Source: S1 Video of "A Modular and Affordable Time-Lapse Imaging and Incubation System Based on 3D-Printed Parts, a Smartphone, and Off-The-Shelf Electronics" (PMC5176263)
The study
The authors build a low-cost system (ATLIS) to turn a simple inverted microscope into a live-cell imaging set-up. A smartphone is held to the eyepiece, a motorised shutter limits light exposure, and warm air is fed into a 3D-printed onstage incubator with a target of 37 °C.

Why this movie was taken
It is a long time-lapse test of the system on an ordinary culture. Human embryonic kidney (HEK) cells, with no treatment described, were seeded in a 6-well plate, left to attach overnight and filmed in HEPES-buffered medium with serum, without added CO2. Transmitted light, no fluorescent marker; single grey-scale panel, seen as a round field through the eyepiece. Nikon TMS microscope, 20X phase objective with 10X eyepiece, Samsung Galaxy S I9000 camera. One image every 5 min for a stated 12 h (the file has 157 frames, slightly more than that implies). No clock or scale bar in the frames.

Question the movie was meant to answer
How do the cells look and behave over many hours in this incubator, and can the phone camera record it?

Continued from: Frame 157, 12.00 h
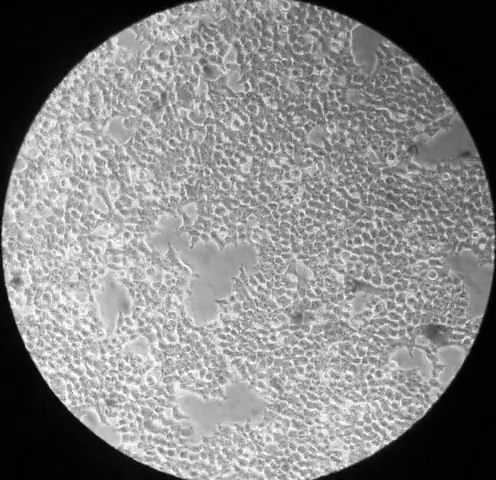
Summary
HEK cells grip the plastic through integrin adhesions and each other through cadherin junctions; HEK293T-derived cells lacking N-cadherin grow as isolated cells (PMC5936767). Actin protrusions push free margins outward and myosin tension pulls them in, so gaps can close, round up or tear open. At 0.00 h the cells formed a connected but open network with many taut, concave borders, and about 20% of the field was bare. Within roughly the first hour most became separate, bright-edged polygons in a cobblestone sheet, probably through compaction, although focus drift may exaggerate this.

Coverage then rose in three phases. Spreading cut bare plastic to about 14% by 1.15 h. From there to 7.3 h filling and tearing nearly cancelled, leaving about 12%: small gaps closed while the left-central opening grew by about 40% between 1.85 and 5.85 h. After 7.3 h filling outpaced tearing and bare plastic fell to about 5%, with the left-central opening more than halved. Throughout, thin links failed (2.2–2.4, 4.5–4.9, 7.0–7.1 h), new ones formed (3.4, 8.5 h), and some filled gaps reopened. Several round cells turned lumpy and then flattened in place, and the sheet never detached. Molecular forces are inferred from shape and motion.

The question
The movie answers it partly. The cells stay largely attached, joined and motile for 12 h, and coverage rises from about 80% to 95%. The phone records this well: cell outlines are readable from about 1 h on, and gap closure and link failure can be followed at 5 min intervals.

It does not show that the incubator keeps cells normal. There is no control in a standard CO2 incubator, and temperature and pH are not visible. No division was proven; the best candidate is a margin cell that rounds up by 10.7 h, turns lumpy at 11.46 h and is replaced by two adjoining bodies. Resolvable cell bodies rise by about a quarter from 3 to 12 h, which suggests growth, but division, entry from outside the field and death cannot be separated. Widespread acute stress looks unlikely; milder stress remains possible.

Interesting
1. Between 3 and 12 h the sheet covers about 14% more area, yet cell bodies within it become slightly denser, by about a tenth. Respreading alone should thin the sheet, so more cells are probably present, through undetected division or migration into the field. The gain is clear, its cause uncertain. Nuclear labelling with EdU and a wider field would separate these.

2. The cobblestone change came mostly in the first hour. It could be myosin-driven compaction after handling, cooling or a pH shift; HEK 293 cells are semi-adherent and grip less well at lower temperature (PMC9269970). The denser sheets in the authors' scratch-wound movie show no such early rise in outline contrast, so the change may depend on density or handling. I am moderately confident it is partly real. Logging temperature and pH, taking focus stacks and adding blebbistatin would test it.

3. Thin links often fail abruptly and their stubs recoil, yet some persist for hours: the right-margin strand lasted until about 7.0 h, then broke between two images. A few adhesions may carry much of the sheet's load, and links may last when junctions reinforce. The failures are clear; the mechanism is a guess. Laser cutting, traction-force imaging and cadherin or vinculin reporters could test it.

